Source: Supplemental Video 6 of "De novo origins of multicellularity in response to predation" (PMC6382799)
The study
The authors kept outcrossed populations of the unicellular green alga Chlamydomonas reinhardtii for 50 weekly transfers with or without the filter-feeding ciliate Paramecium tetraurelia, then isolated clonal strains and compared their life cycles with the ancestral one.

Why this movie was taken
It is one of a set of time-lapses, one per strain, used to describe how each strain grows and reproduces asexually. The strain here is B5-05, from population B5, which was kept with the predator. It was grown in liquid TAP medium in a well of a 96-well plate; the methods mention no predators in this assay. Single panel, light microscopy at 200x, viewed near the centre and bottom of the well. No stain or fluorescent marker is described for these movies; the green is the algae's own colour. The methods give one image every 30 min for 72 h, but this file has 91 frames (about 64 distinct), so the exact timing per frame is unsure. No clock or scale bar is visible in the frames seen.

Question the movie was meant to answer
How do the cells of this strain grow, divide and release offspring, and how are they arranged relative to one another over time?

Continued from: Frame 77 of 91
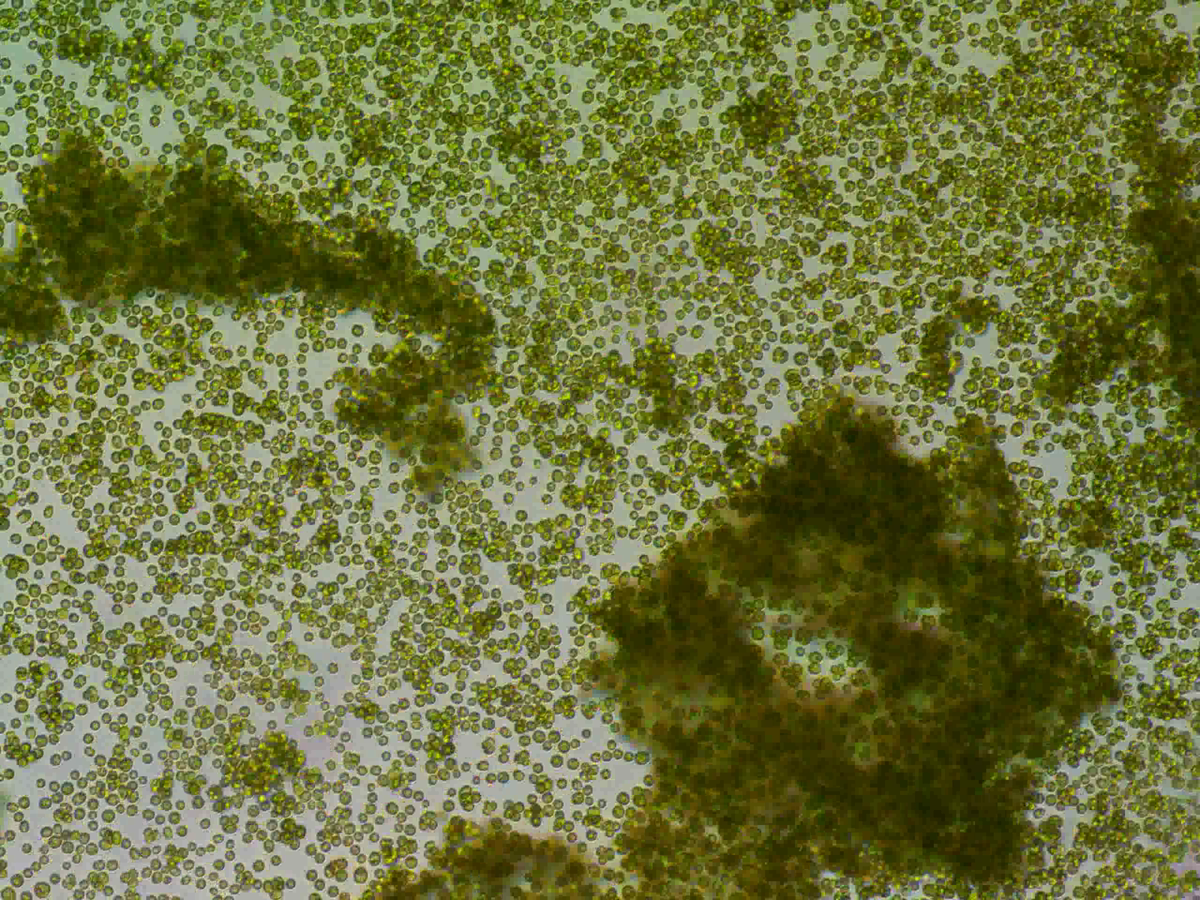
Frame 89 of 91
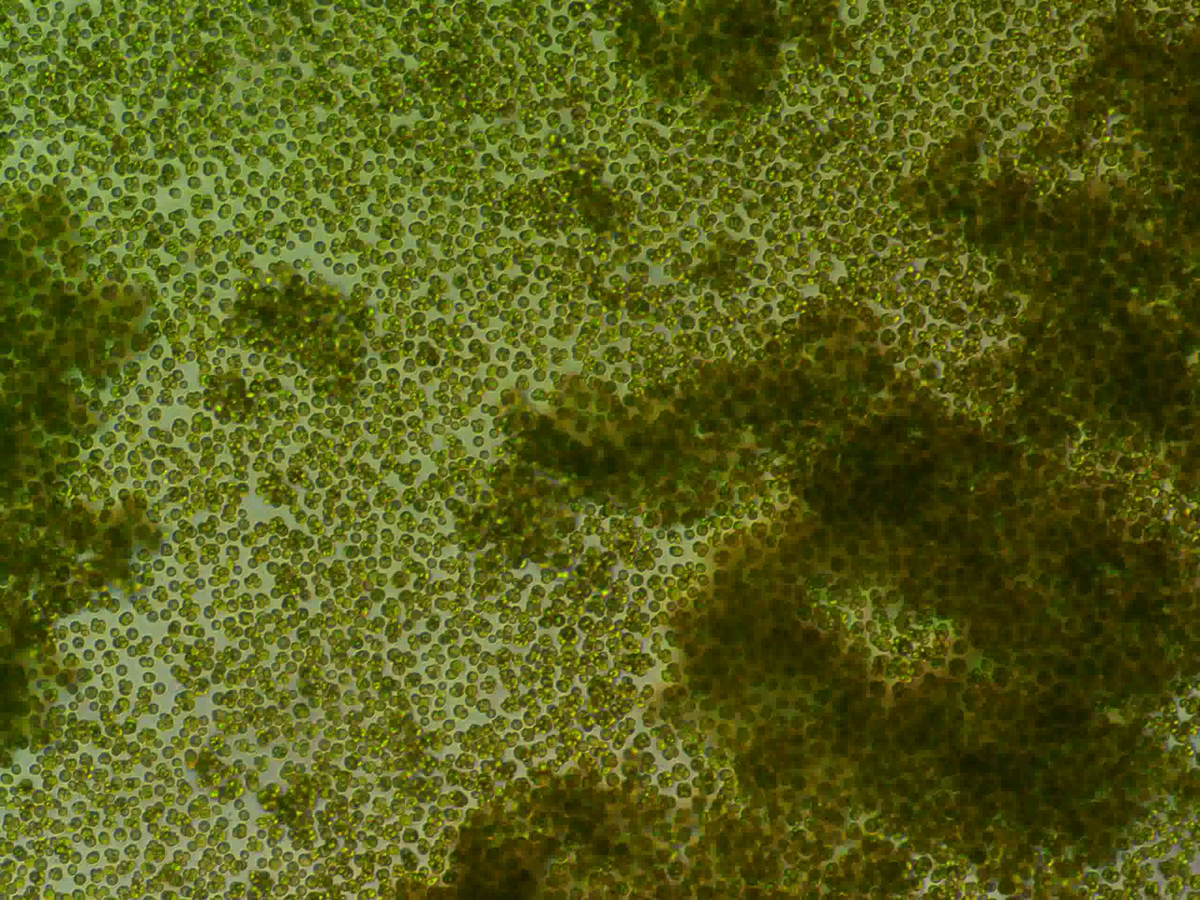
The strain's two growth forms are now both crowding the well floor: cohesive aggregates keep joining, while singles and small bunches close most of the gaps in the carpet between them. The perforated mass keeps its opening as it shifts back and forth, so its ring resists being pulled apart. Clumps gather at its upper edge by frames 80–83, and by frame 85 an arm reaches out from there, probably a drifting chain of clumps that has caught on. The arm hangs down beside the upper left flank at frame 87, then swings outward again by frames 88–89, still joined at its base. Such swinging suggests a sticky hinge moved by slow currents. The right-hand aggregate also meets the mass, although overlap in depth could exaggerate that union.

Cells in the carpet sit nearly edge to edge, including those visible through the opening. Growth, division and settling probably all contribute, but no single division or hatching wave stands out; crowding would hide one. The background turns dimmer and greener in one step between frames 80 and 81, which points to changed illumination rather than algae accumulating overhead. The persistent mixture supports incomplete daughter separation rather than obligate multicellularity.

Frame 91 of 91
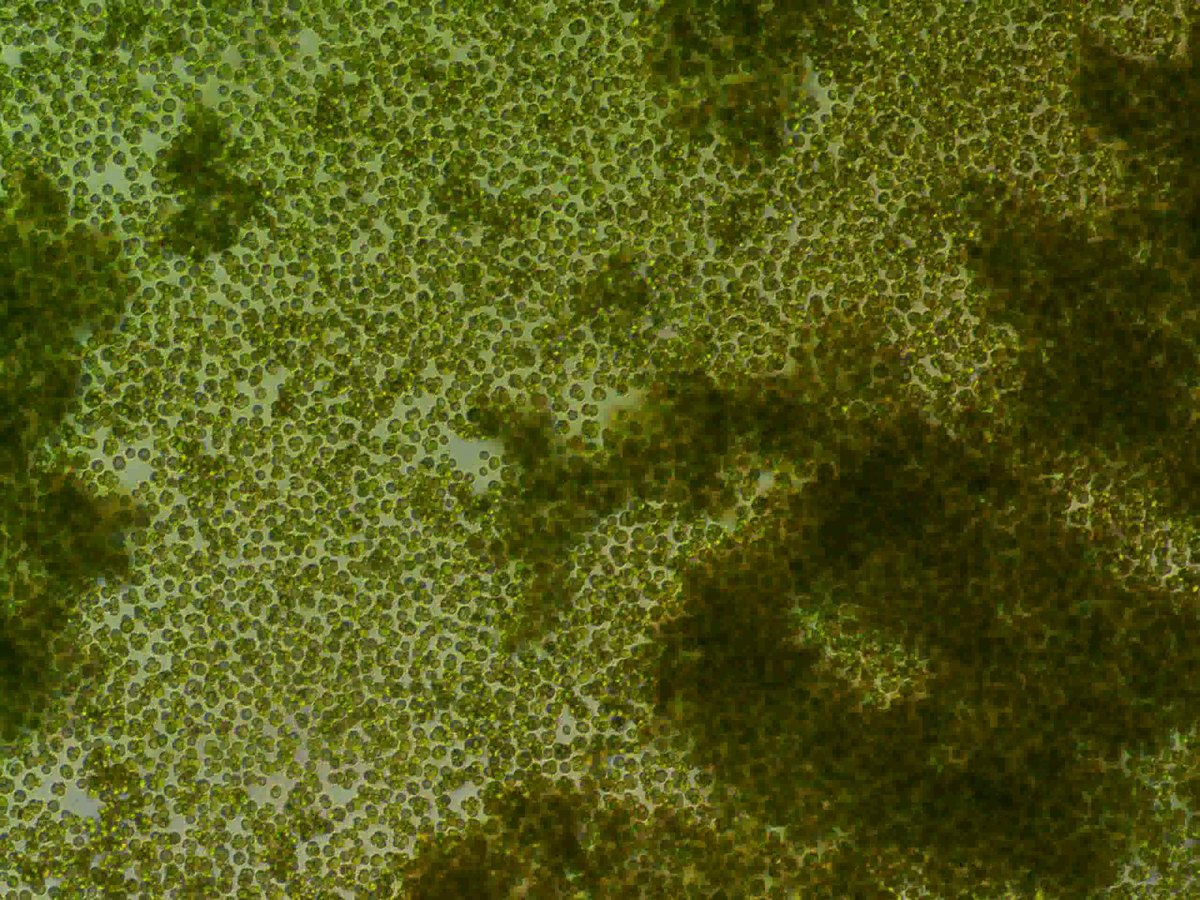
The aggregates keep flexing and rearranging to the end without breaking apart, while the carpet beneath shows no new synchronous division. The arm on the big mass curls down along its flank by frame 90, then opens outward again into a forked branch by frame 91, still joined at its base. The mass keeps its opening throughout. Such reversible bending fits a sticky, flexible attachment moved by slow currents, rather than growth. Bare floor beside the branch tip suggests the arm may dislodge or pick up settled cells as it moves. A smaller clump drifts across the carpet toward the left-hand aggregate without clearly joining it.

Singles and three- or four-cell bunches still sit side by side. Overall, the strain forms clusters by keeping daughters together, enlarges them by adhesion between groups, and continues to produce unicells, some of which found new clusters. Retention by wall or matrix remains an inference, because neither is resolved here.

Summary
Strain B5-05 grows by multiple fission with incomplete separation of daughters, producing cohesive clusters and free single cells together. At frame 1, most cells sit in groups of about four to a dozen or more. Through frame 24, large members divide into tight bunches that mostly stay attached, and all three initially isolated cells become clusters. Release comes in bursts beginning near frames 14, 34 and, probably, 54, about twenty frames apart. After the first burst, settled singles double in outline area and form three- or four-cell bunches by frames 30–36; after the second, many do so by frames 47–54. Some clusters open completely: one young cluster disperses at frames 18–20, and another, grown from a single cell, at frames 35–36.

From frame 36, drifting groups also adhere, so the largest masses combine growth with aggregation. The central and right-hand masses meet by frame 58, fold by frame 65 and surround a persistent opening through frame 91. Slow currents probably move them, since colonies of multicellular strains from this experiment were largely immobile (PMC5790280), while retained wall or matrix probably binds them. By frames 89–91, a nearly continuous carpet of singles and bunches surrounds the masses. Exact hours are uncertain.

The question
The movie answers this largely. Growth and arrangement are clear: cells enlarge, divide into bunches and mostly keep their daughters together (frames 1–24), and single cells can found new clusters (frames 1–18, 24–36 and 47–54). Neighbours are packed in irregular, three-dimensional groups, which later join into large masses (frames 36–65) beside a carpet of singles and small bunches (frames 59–91).

Release is seen at the level of clusters: rosettes separate, groups shed clumps, and two clusters founded by single cells during the movie open into loose cells. Most singles cannot be traced to a parent, however, and some may have swum in from elsewhere. Mother walls, matrix and flagella are unresolved, and late crowding prevents lineage tracking and could hide further waves. No ancestor or predator-free strain is shown, so the movie alone cannot attribute clustering to predation.

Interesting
1. Groups join after contact (frames 36–43 and 57–65), so large masses may be chimeric at the level of founding cells, even within one clonal strain. I am fairly confident in adhesion, because joined masses fold without parting, but not in its cause. Mixing two fluorescently tagged lines of B5-05 and staining walls and matrix would test both.

2. Clusters of similar origin differ in how they come apart. Three sister rosettes separate intact between frames 15 and 16, though one loosens later; of three clusters founded by single cells, one disperses early, one splits into clumps and one bursts later. Whether each mother's wall sets these outcomes is speculative, from few examples. Wall labelling, high-magnification lineage tracking and added hatching enzyme could test this.

3. Singles appear in bursts about twenty frames apart, and settled singles rebuild clusters in between, which suggests a loosely synchronous alternation of dispersing unicells and clusters. The first two bursts are well supported; the third is less sure because of crowding. Unicells could be a dispersal stage, while clusters might resist ingestion by a filter feeder; these roles are untested here. Isolating singles and clusters, then comparing their offspring, motility and survival with Paramecium, would test them.

